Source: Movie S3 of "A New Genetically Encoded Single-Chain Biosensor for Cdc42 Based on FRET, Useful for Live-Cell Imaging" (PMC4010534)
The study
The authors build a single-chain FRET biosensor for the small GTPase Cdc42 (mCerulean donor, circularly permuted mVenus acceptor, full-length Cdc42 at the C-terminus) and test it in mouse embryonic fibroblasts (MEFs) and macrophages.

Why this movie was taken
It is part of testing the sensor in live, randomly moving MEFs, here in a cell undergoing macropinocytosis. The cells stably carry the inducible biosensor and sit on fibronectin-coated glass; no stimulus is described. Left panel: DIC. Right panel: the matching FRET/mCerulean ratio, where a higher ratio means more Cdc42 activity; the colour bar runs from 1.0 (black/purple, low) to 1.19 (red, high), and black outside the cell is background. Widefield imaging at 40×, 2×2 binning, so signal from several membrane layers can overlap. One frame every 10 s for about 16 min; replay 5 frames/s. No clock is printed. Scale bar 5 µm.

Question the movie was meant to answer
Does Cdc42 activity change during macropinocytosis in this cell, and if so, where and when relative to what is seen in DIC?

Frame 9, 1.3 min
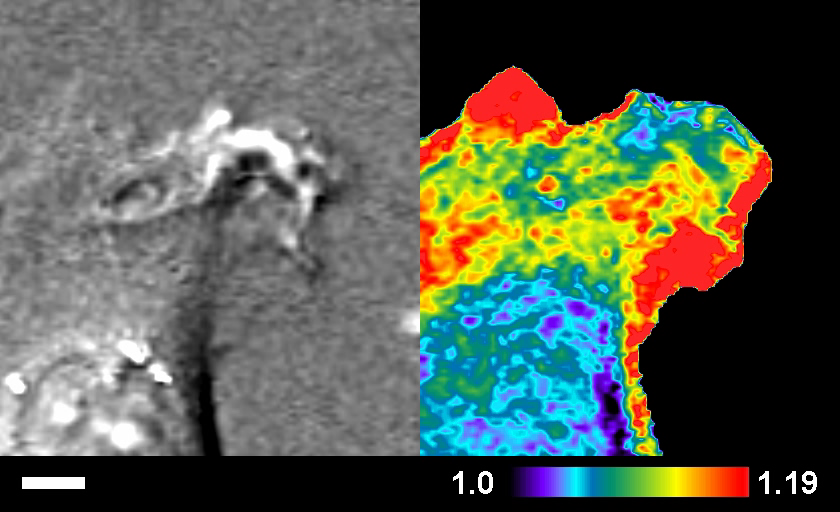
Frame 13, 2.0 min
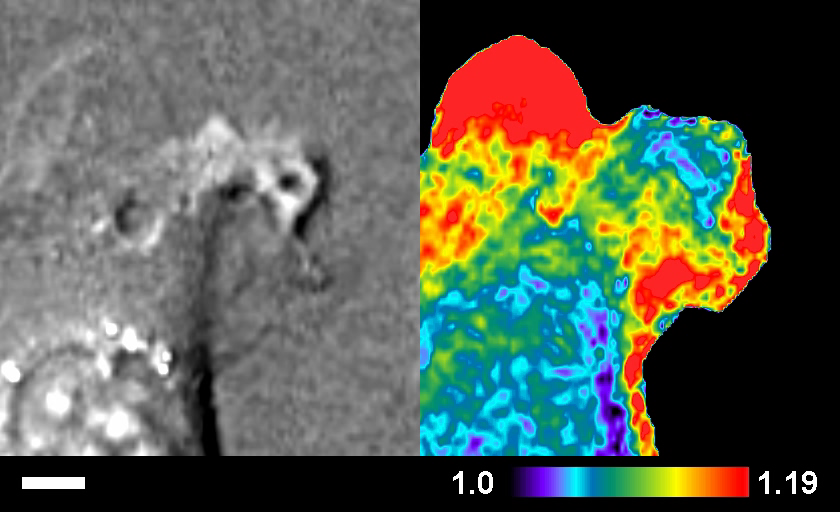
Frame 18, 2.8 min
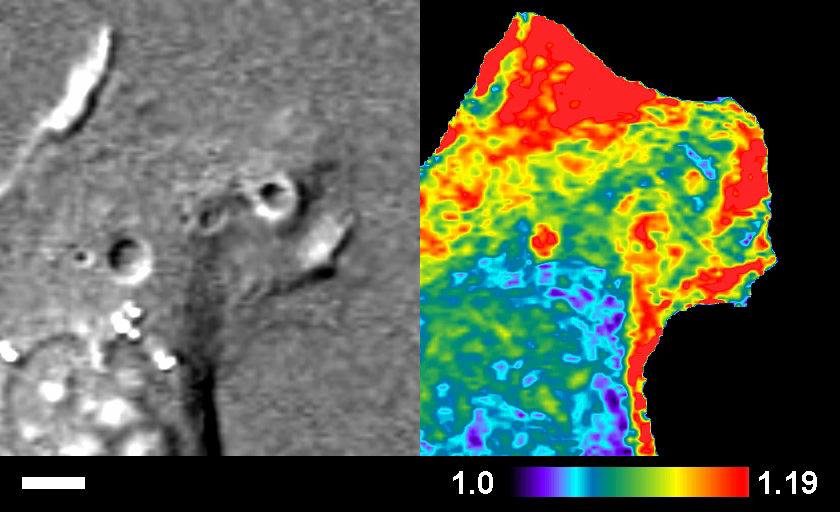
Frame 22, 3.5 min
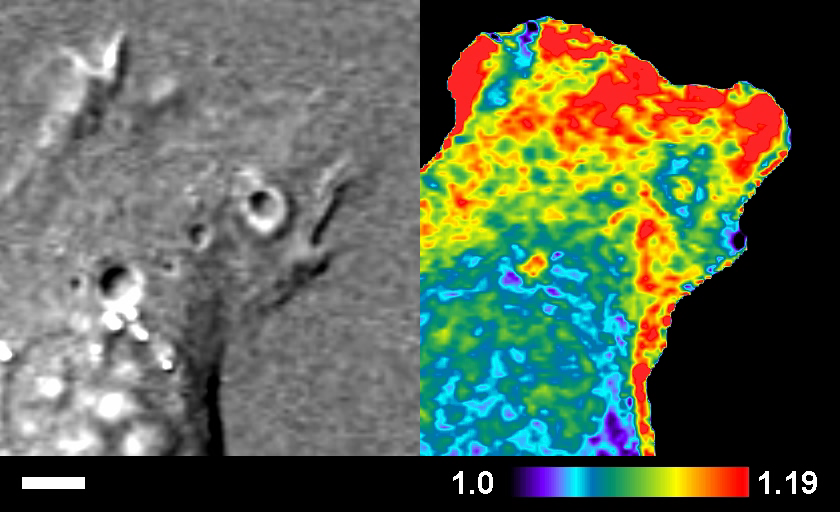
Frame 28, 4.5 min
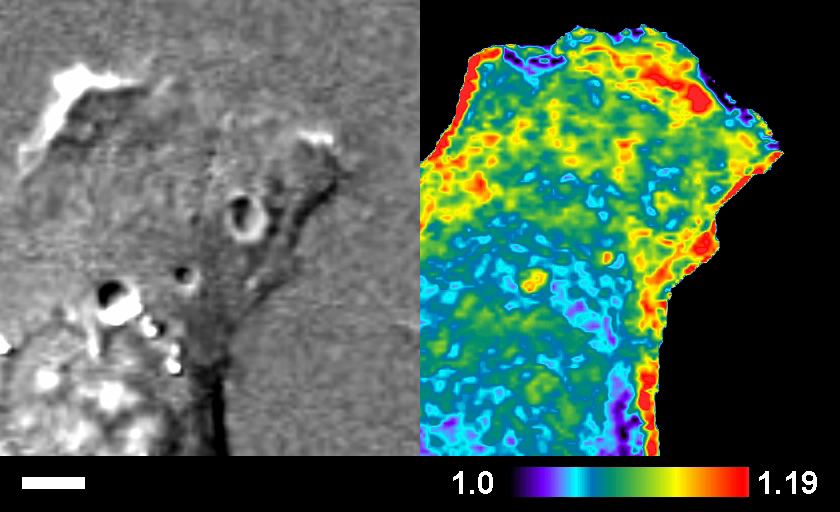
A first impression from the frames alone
A high-ratio spot appears before the vacuole rounds, then changes without a matching change in vacuole size and recovers about 8 min later. Seen: a small high-ratio spot appears at about 0.5 min, when DIC shows only an oval ring. It is largest and strongest at about 2.0-3.0 min, as the vacuole rounds and moves inward, and shrinks once the vacuole parks against the granules. It nearly saturates again at about 10.6-11.1 min, shortly before the vacuole resumes inward drift, although the DIC outline looks similar in size. Inference: a spot caused only by a vacuole displacing cytoplasm should follow vacuole size and depth, so this history leaves room for renewed Cdc42 activity on or beside an old macropinosome. Depth changes could still cause it. The corner vacuole is a counterexample to a simple link with motion, because it moves quickly as its spot weakens near 8.6 min.

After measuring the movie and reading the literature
Cdc42 spot on vacuole dims, partly recovers
In one cell, a bright Cdc42-sensor spot on a swallowed fluid vacuole fades and partly brightens minutes later, but most other vacuoles tracked in two further movies carry weaker spots too, so it need not mean that Cdc42 was switched on again.

As a fibroblast swallows fluid, the vacuole appears in DIC as an oval ring, rounds up and travels to the granules by the nucleus. The reader saw a high Cdc42-ratio spot accompany it, fade, and return about eight minutes later.

What would decide the cause cannot be run here: separate donor and FRET intensities, an inactive sensor on these vacuoles, z-stacks. Cause is therefore untested.

The spot is real. I converted colours to ratio, tracked the vacuole and compared the spot with its surround and with the same search elsewhere. It exceeds the null in every frame 14-80. The panels are misaligned by about 25 px; once corrected, the spot lies on the vacuole. It is weak over the oval ring, reaches 0.090 in frames 14-23 (clipped), falls to 0.057-0.059 in 34-58, then averages 0.075 and 0.071 up to frame 80. The step passes a block permutation (p=0.009) but single frames swing between 0.05 and 0.10. The return occurs in 1 of 2 vacuoles tracked in this cell.

Excess does not follow fitted radius after frame 24, so a size-only account fails. The rise coincides with vacuole A leaving the granules and nucleus, and disappears when texture, granule cover and distance are modelled together, but these are collinear. The same positional rule does not hold in vacuole B: granule cover is unrelated to excess, and edge distance has the opposite sign. So I have no established cause for the late step.

A standing spot, however, need not mean a special event. Against a null placed around the same vacuole, 36 of 44 tracks in S1 and 34 of 49 in S2 are positive, growing with radius in both. The remaining 23 are not, and most single detections are within noise. One of four usable long S1 tracks also falls and partly regains excess. In Fig S5 a phagosome is an mVenus hole with high ratio.

Only then the paper: it reports a burst at closure and persistent elevation in transit. Fig 2C follows this cell to about 4 min of the movie, before the late rise. Fig S2 holds mutant bar plots, not macropinosomes. A related MEF study found that an inactive RhoA sensor kept about half of the vesicle burst.

Conclusion: the early part is in the source; what remains new is a modest late rise in one vacuole. I favour a mostly geometric standing spot, about 60%; renewed activity is possible but undemonstrated, about 15%.

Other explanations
1. Renewed Cdc42 activity on an old macropinosome (about 15%). Seen in 1 of 2 vacuoles. FOR: late step (permutation p=0.009) without radius change; not shared with B (rho -0.40); the positional account fails to repeat in B. AGAINST: high scatter, confounded with texture and position, no inactive-sensor, intensity or z data.

2. Continuous Cdc42 activity on the vacuole, as the authors state, with later changes optical or noise (about 18%). FOR: excess in every frame 14-80 of A. AGAINST: 70 of 93 vacuole tracks in S1/S2 also exceed local null. That does not exclude activity on all of them.

3. Noise or focus flicker alone for the late step (about 7%). FOR: high-pass excess follows ratio texture (rho 0.44, p=0.006). AGAINST: step survives texture alone (t=3.0) and permutation.

4. Spot beside the vacuole: rejected, the offset is panel misregistration.

5. Donor/FRET channel misregistration: not testable without channels. By eye the block averages show one compact spot without a consistent dark partner.

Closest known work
Nearest: PMC4010534 (source, opened). Same cell; reports burst at closure and sustained elevation in transit. Left as new: only a modest, partial late rise in one vacuole, cause unknown.

PMC3818223 (opened): RhoA and RhoC sensors in MEF macropinocytosis. RhoA bursts on the vesicle after closure, RhoC does not; the inactive T19N RhoA sensor kept about half the burst (n=12 vs 14 events). Different GTPases; no late second rise in the passages read.

PMC8418531 (opened, passages): background and noise create false ratio gradients in low-volume regions, shown at cell edges, not vacuoles.

PMC4179697 (review, opened, Cdc42 passages): Cdc42 activation in some cell types during macropinocytosis, necessity not established; no second rise in those passages.

Abstracts only: PMC4634337, PMC5943408, PMC8590015; none mentions a repeat Cdc42 rise on an old macropinosome.

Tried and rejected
First DIC tracker timed out, rewritten with FFT. Raw 20-px offset first looked like a spot beside the vacuole; cell-edge registration corrected it. Row-by-row edge comparison mixes DIC shear with fluorescence halo; not used. Radius as sole predictor failed in 24-80. Granule cover as a general predictor failed in B, and edge distance has opposite signs in A and B. Whole-frame common-mode change rejected: A and B move oppositely. Random-position null was not matched for location and repeated detections were not independent; replaced by a local null counted per track. One S1 track with excess 0.17 near the cell edge was not used. Speed correlates with excess over 14-80 (rho 0.46), but the fast phase coincides with the early maximum; not taken as causal.

